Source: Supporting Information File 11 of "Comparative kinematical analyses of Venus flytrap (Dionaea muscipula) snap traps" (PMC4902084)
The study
The authors film Venus flytrap snap traps to compare how they move in air and under water, in half-year-old seedlings and adult plants, and during closing and opening. The plants were greenhouse-grown in a botanic garden.

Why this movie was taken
It is the opening recording of one adult trap, made for comparison with a seedling trap and with closing movements. A trap has two lobes joined by a midrib, with teeth along the upper lobe margins and trigger hairs that receive the mechanical stimulus. From earlier work, adult lobes flip their curvature when they snap shut. A closed trap was filmed in time lapse with a camera on a horizontally adjusted stereo microscope, in ordinary colour with no fluorescent marker. Single panel; stated recording speed 1 frame per 15 min, playback 20 fps. No clock or scale bar is visible in the frames supplied; total duration is not stated for the file.

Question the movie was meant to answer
How do the two lobes move during opening, in terms of their spacing, speed and shape over time?

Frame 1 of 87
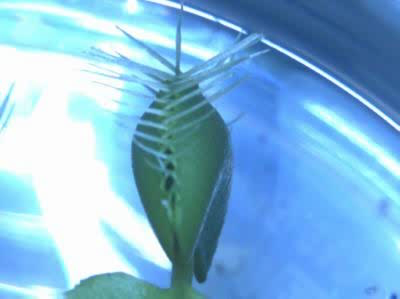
This is a Venus flytrap leaf whose blade has become a trap: two lobes hinged on a midrib, carried on a green petiole and fringed with stiff marginal teeth. In earlier work, touching the trigger hairs fires action potentials, and two in quick succession usually make the lobes snap. Water shifts and cell-wall changes strain the outer and inner tissue layers unequally, and in adult traps the stored elastic energy is released as the lobes flip curvature. Reopening takes hours and has long been put down to turgor and cell growth, but the mechanism is unsettled: in large traps both faces of the lobe strain, and a few traps end with a slow reverse snap (PMC9353449). The movie asks whether the lobes simply drift apart or also flip back, and at what pace; at one frame per 15 minutes, 87 frames would span about 21.5 hours.

The trap is now shut. Its teeth cross over the opposite lobe, and both lobes bulge outward, the curvature expected after snapping, enclosing a chamber. The margins meet but are not sealed: dark gaps remain between tooth bases toward the petiole. Digestion normally flattens the lobes and seals the rim (PMC9478607), so this looks like a caging closure. No prey is visible, and what triggered closure cannot be told from this frame.

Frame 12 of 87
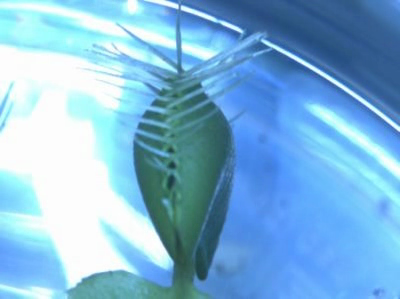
The trap stays shut through this interval, about 2.75 hours at the stated frame rate, with no clear separation of the lobes. The teeth still cross at the same places, the gaps between tooth bases keep about the same size after the first half hour, and both lobes still bulge outward. Within roughly the first hour the shut trap rises very slightly on its stalk while the petiole stays put, and then it holds still; this is a small posture change, not opening.

The gaps also fail to narrow. In other work, a trap holding struggling prey keeps receiving trigger-hair signals, and over hours flattens its lobes and presses its margins into a seal for digestion (PMC9478607). The lack of tightening, with the lobes still bulging, fits an unfed trap held in the caging state. Empty traps usually reopen within 16–44 hours of closing (PMC9353449), so this pause may be the end of that wait, though the time since closure is unknown.

The tissue layers may already be straining, but any difference across the lobe is still too small to move the margins. Opening therefore begins with a lag or a very slow phase, with no sign of curvature reversal yet.

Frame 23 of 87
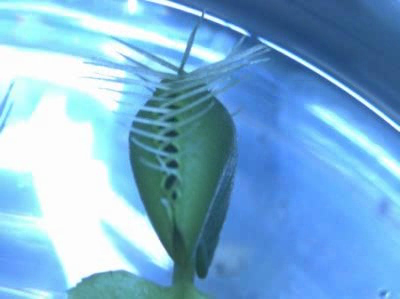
The trap has begun to open: the lag ends and the lobe margins start to part. Small new gaps appear between tooth bases midway through this 2.75-hour interval, first one near the petiole, then others higher up. They widen slowly at first and most clearly in the last half hour, when the open area between the teeth about doubles, so separation is accelerating. The parting spreads up the margin toward the lobe crests. The teeth still interlock, so the cage remains largely closed.

Both lobes still bulge outward and the trap has become slightly broader, so separation begins without a visible curvature flip. Inner-side cells are probably expanding relative to the outer side, through water uptake and wall yielding, and so gradually unbending the lobes; bending near the midrib could also contribute. The tooth at the crest tilts sideways, as crossed teeth begin to slide past one another. In other traps, friction between interlocked teeth and sticky rim nectar can hold the rims and then let them pop (PMC9353449), so part of the late acceleration may be teeth coming free. Opening so far favours gradual strain over elastic release, but a later snap remains possible.

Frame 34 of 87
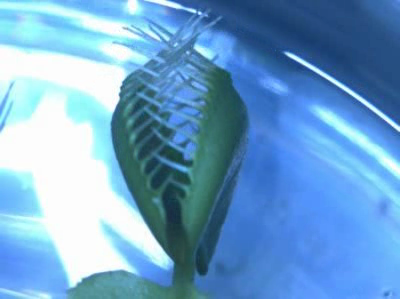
The trap now opens in earnest: both lobe margins retreat over about 2.75 hours, turning the row of small gaps into one broad slit. Separation picks up within the first hour and then continues steadily, with both lobes moving together and no jump between frames. The slit is widest in the middle and toward the lobe crests and narrow near the petiole. The teeth still bridge it, but with much less overlap, so the cage is loosening.

The lobes remain convex outward, so no curvature flip is visible. However, the slit widens more than the trap's outline does, and less of each outer face is seen. The lobes are therefore probably flattening as inner-side cells expand relative to the outer side, although rotation about the midrib would look similar from this angle. The steady pace fits growth and turgor-driven strain better than elastic release.

Background now shows through the chamber, and no prey is visible in the exposed part, which modestly supports an unfed trap.

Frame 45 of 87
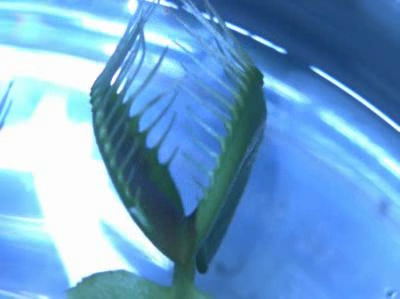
The trap now passes from a loosened cage to an open one. Over about 2.75 hours the lobes spread at a nearly constant pace, with no jump between frames, and the teeth disengage: they still cross at first, then draw apart in the middle and toward the midrib, and only the longest teeth at the lobe crests still converge.

The lobe crests, which had curved in over the chamber, now stand near the trap's widest point, and both outer profiles look straighter, though the lobes are still slightly bowed outward. This fits continued expansion of inner-side cells relative to the outer side, unbending each lobe. Rotation about the midrib may contribute, because both effects would widen the V, and the near margins still hide most of the tissue beside the midrib. The steady rate argues against a snap: a flip lasting less than 15 minutes would still leave a step in lobe posture from one frame to the next, and none appears.

The exposed chamber shows no prey. Both tooth rows of one lobe, near and far, can now be seen at once.

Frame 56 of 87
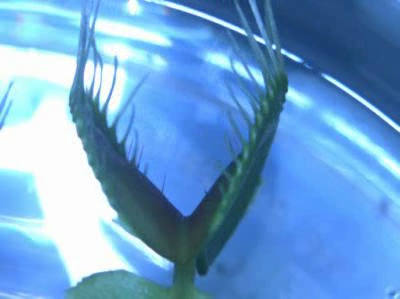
The trap is now becoming an open V, and each lobe begins to lose its outward bulge. Over about 2.75 hours the crests move roughly a fifth farther apart, perhaps slightly more slowly late on, and even the longest teeth come apart, so the cage no longer bars escape.

The hinge region settles first. As the near margins draw back they uncover the inner faces beside the midrib, and by about the middle of the interval these already hold a fixed angle while the crests go on spreading. The lobes are therefore now opening mainly by bending above the hinge, not by turning about it. The curvature change runs upward from the midrib: the far margin of one lobe first stands inside its midsection, then disappears behind it, and on the other lobe the near margin draws back to uncover the inner face. The lower midsections are probably flattening and starting to arch into the chamber, while the upper lobes still curve toward each other. This looks like progressive reversal rather than a whole-lobe flip. In strain maps of large traps, the inner face likewise expands first at the base and then toward mid-lobe (PMC9353449).

Short, thin spines now standing out from the inner faces are probably trigger hairs, accessible to prey again. Their exposure does not show that the trap can fire yet.

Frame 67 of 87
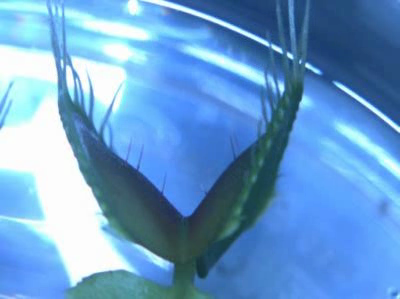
The trap is finishing its opening by reshaping its lobes, and the spread is slowing down. Over about 2.75 hours the crests move roughly an eighth farther apart, with smaller gains toward the end. The V close to the midrib keeps nearly the same angle while the inner faces swell into the chamber and the margins bend back. Curvature change therefore probably contributes more than hinge rotation here.

The inward bulge is now clear in the middle of both lobes, which supports the earlier reading of reversal spreading up from the midrib. The crests still turn upward, but less toward each other. Continued expansion of inner-side cells relative to the outer side would bow the lobes this way, probably storing elastic energy for the next closure. No jump appears between frames.

Three thin spines now stand clear of the teeth on each lobe, the usual trigger-hair number, which strengthens that identification.

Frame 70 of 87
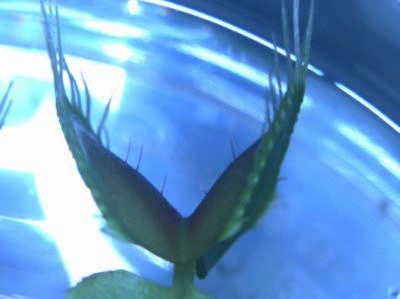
The trap is still opening, but only slowly, and the remaining movement is concentrated in the upper lobes and rims. Over about 45 minutes the crests separate by only about 2%, a slower rate than the average over the previous interval. The V at the midrib and the trigger hairs on the inner faces hardly move. The long marginal teeth swing outward more at their outer parts than at their bases, so the rim is rotating outward as well as shifting.

This supports curvature change over hinge rotation: a rigid turn about the midrib would have carried the trigger hairs along too. The inward bulge is spreading toward the rim after the midsections have nearly settled. Inner-side cells near the margin may still be expanding, or the outer side there may be shortening; in strain maps of other reopening traps, the outer face contracts toward the rim at the end while the inner rim stays neutral (PMC9353449).

The crests still turn upward, so reversal remains incomplete there. The lobes show no jump, and nothing here shows whether the trap is ready to fire.

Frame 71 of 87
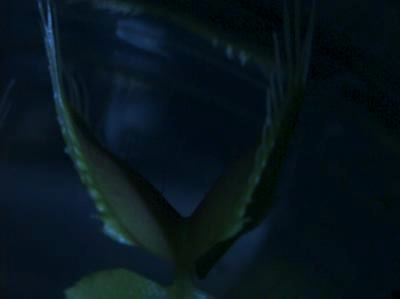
The trap holds almost the same open posture over these 15 minutes. The V at the midrib is unchanged and the crests barely move, while the long teeth on one lobe lean outward by only a trace, consistent with the slow late reshaping of the rim. Any remaining strain in the lobes is now too slow to displace them clearly in one frame interval.

The surroundings have darkened sharply. The light had been almost constant for about 11 hours before falling in a single interval, so a lamp has probably gone off rather than daylight fading, and most of the opening took place under steady light. The trap shows no immediate movement in response, though one interval cannot exclude a slower effect of darkness on turgor or growth. The trigger hairs are lost from view only because the bright background has gone.

The remaining side light grades from a pale band near one lobe's margin into shade toward the chamber. This probably marks the inner face curving away from the light, modestly supporting the inward bulge inferred earlier.

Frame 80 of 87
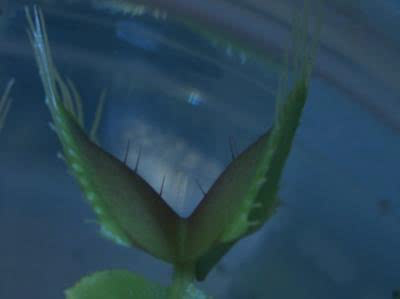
The trap keeps opening very slowly, now almost entirely by rolling its rims outward. Over about 2.25 hours the crests gain only a few percent in spacing, a lower rate than before the darkening, while the marginal teeth lean out further on both lobes and the near margin of one lobe draws back from the chamber. The V at the midrib hardly changes, and the trigger hairs reappear in nearly their old places as the light returns, so the hinge stays as settled as it was before the rims began this late roll.

The inward bulge is extending toward the margin, probably as inner-side tissue near the rim still expands, outer-side tissue shortens, or both. The crests still turn upward, so each lobe keeps a mixed curvature.

The rim shifts gradually through darkness and brightening, with no jump, so this late reshaping does not need bright light. Its slowing could reflect darkness, but it had begun earlier, which favours strain approaching its limit. The light returns gradually over about an hour and a half, as daylight would.

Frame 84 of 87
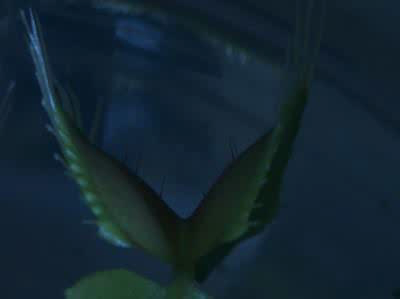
The trap is still finishing its opening, with the remaining movement confined to the rims. Over about an hour the long teeth on both lobes lean slightly farther outward, and the margin of one lobe rolls back a little. The crests gain perhaps 1% in spacing. The V at the midrib and the trigger hairs near it keep their places, so the hinge and lower lobes have effectively settled. Tissue near the margin is probably still straining slightly, inner side longer relative to outer, with this strain close to its limit. The upward-turned crests show that curvature reversal remains incomplete there.

The light brightens, then falls steeply within about half an hour, as daylight does when cloud passes, though changing room light would also fit. The rim neither reverses nor jumps as the light changes, which supports slow strain largely independent of short-term illumination, though a delayed light effect cannot be excluded.

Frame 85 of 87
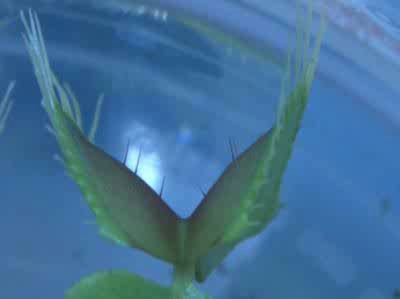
The trap holds its open posture over these 15 minutes. The crests, the V at the midrib, the trigger hairs and the long teeth keep their places within what can be measured, so any remaining strain near the rims is too small to show in one interval. This fits an opening movement that has nearly reached its limit.

The returning light shows the lobes' shape more clearly. Each inner face runs from the rolled-back near margin up to a rounded ridge bearing the trigger hairs, as expected if the midsection bulges into the chamber, while the crests still turn upward. The darker, brownish tone of the inner faces may include anthocyanin, though shading could look similar.

The light has swung from dim to bright within one interval, which broken cloud in daylight or a lamp could do. The lobes show no immediate response to it, but a delayed effect remains possible.

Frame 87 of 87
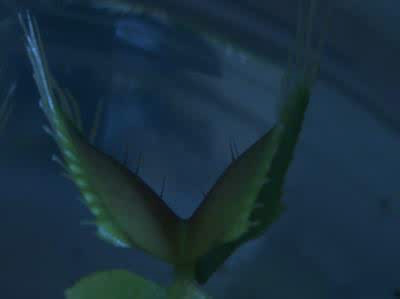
The trap ends the movie essentially settled in its open posture. Over these 30 minutes the crests, the V at the midrib and the trigger hairs hold their places, and the teeth on one lobe lean outward by a trace at most, so any remaining strain near the rims is now barely detectable.

The light drops sharply in the last interval without an immediate movement of the lobes. The remaining side light grades from pale in the middle of one inner face to deep shade at the ridge bearing the trigger hairs, again fitting an inward bulge, while the crests still turn upward. Reversal is therefore clear in the midsections but incomplete at the crests.

Across the movie, the lobes pass together through a lag, acceleration, steady spreading and a long slowdown, with no visible snap. This matches the smooth reopening of normal-sized adult traps in other work (PMC9353449) and fits gradual differential strain, probably driven by turgor and growth, better than sudden elastic release. Restored excitability remains untested.

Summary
A Venus flytrap snaps shut quickly but reopens slowly. Reopening has long been attributed to turgor and cell growth, but strain maps of large traps show both lobe faces deforming, and a few such traps end with a slow reverse snap (PMC9353449). Times here assume the stated 15 minutes per frame.

The adult trap began caged, its teeth crossed and both lobes bulging outward. It stayed shut for about 4 hours, then small gaps opened between the tooth bases. By 8.25 hours these had merged into a slit, and by 11 hours most teeth had disengaged. By about 13 hours the inner faces beside the midrib already held a fixed angle, and by 13.75 hours the cage no longer barred escape and probable trigger hairs were exposed.

The crests kept spreading above this settled hinge. The midsections arched into the chamber, and by 16.5 hours this reversal was clear. After that the rims rolled outward ever more slowly until 21.5 hours. The crests still turned upward at the end. Differential strain between the lobe faces probably drove this sequence, but neither cells nor strain were visible.

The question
This movie answers the question largely for spacing and shape, and only in relative terms for speed, since there is no scale bar. The lobes stay shut (frames 1–12), begin to part (about 16–23), spread steadily (about 25–60), slow (60–80) and nearly stop (80–87). Both lobes move together and by similar amounts.

Both lobes change from outward-bulging (1–34) through straighter profiles (45–56) to inward-bulging midsections (by 67), while the crests remain incompletely reversed (87). No opening snap occurs: even a brief flip would leave a step between frames, and reverse snaps seen elsewhere take 6–60 minutes (PMC9353449). A single viewpoint cannot separate bending from rotation about the midrib early on, but the fixed V from about frame 52 favours bending after that. In the study's seedling movie the lobes reopen while staying bowed outward, with no comparable inward bulge, so the reversal here sets the adult trap apart.

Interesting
First, opening and curvature reversal seem to finish beside the midrib first and spread toward the rim (frames 45–80), leaving mixed curvature. In large traps the inner face expands from the base toward mid-lobe, and the outer face shortens toward the rim at the end (PMC9353449), which could produce this order; geometry could also make the rim lag. I am fairly sure of the order and unsure of the cause. Stereo imaging of surface markers on both faces would separate these possibilities.

Second, the rims kept creeping outward after the lamp probably went off and through abrupt light changes (frames 71–87), whereas most of the opening ran under almost constant light. Late reshaping may not need bright light. Confidence is moderate for immediate effects and low for delayed ones, because slowing had already begun. Matched traps reopened in constant light, in darkness and with shifted light cycles would test this.

Third, the probable trigger hairs were exposed by frame 56, hours before the lobes settled. A trap might sense prey before it has reloaded enough to snap. This is speculative, since no hair was touched. Stimulating hairs at set opening stages, in separate traps, while recording action potentials and closing speed would show whether excitability and mechanical readiness return together.

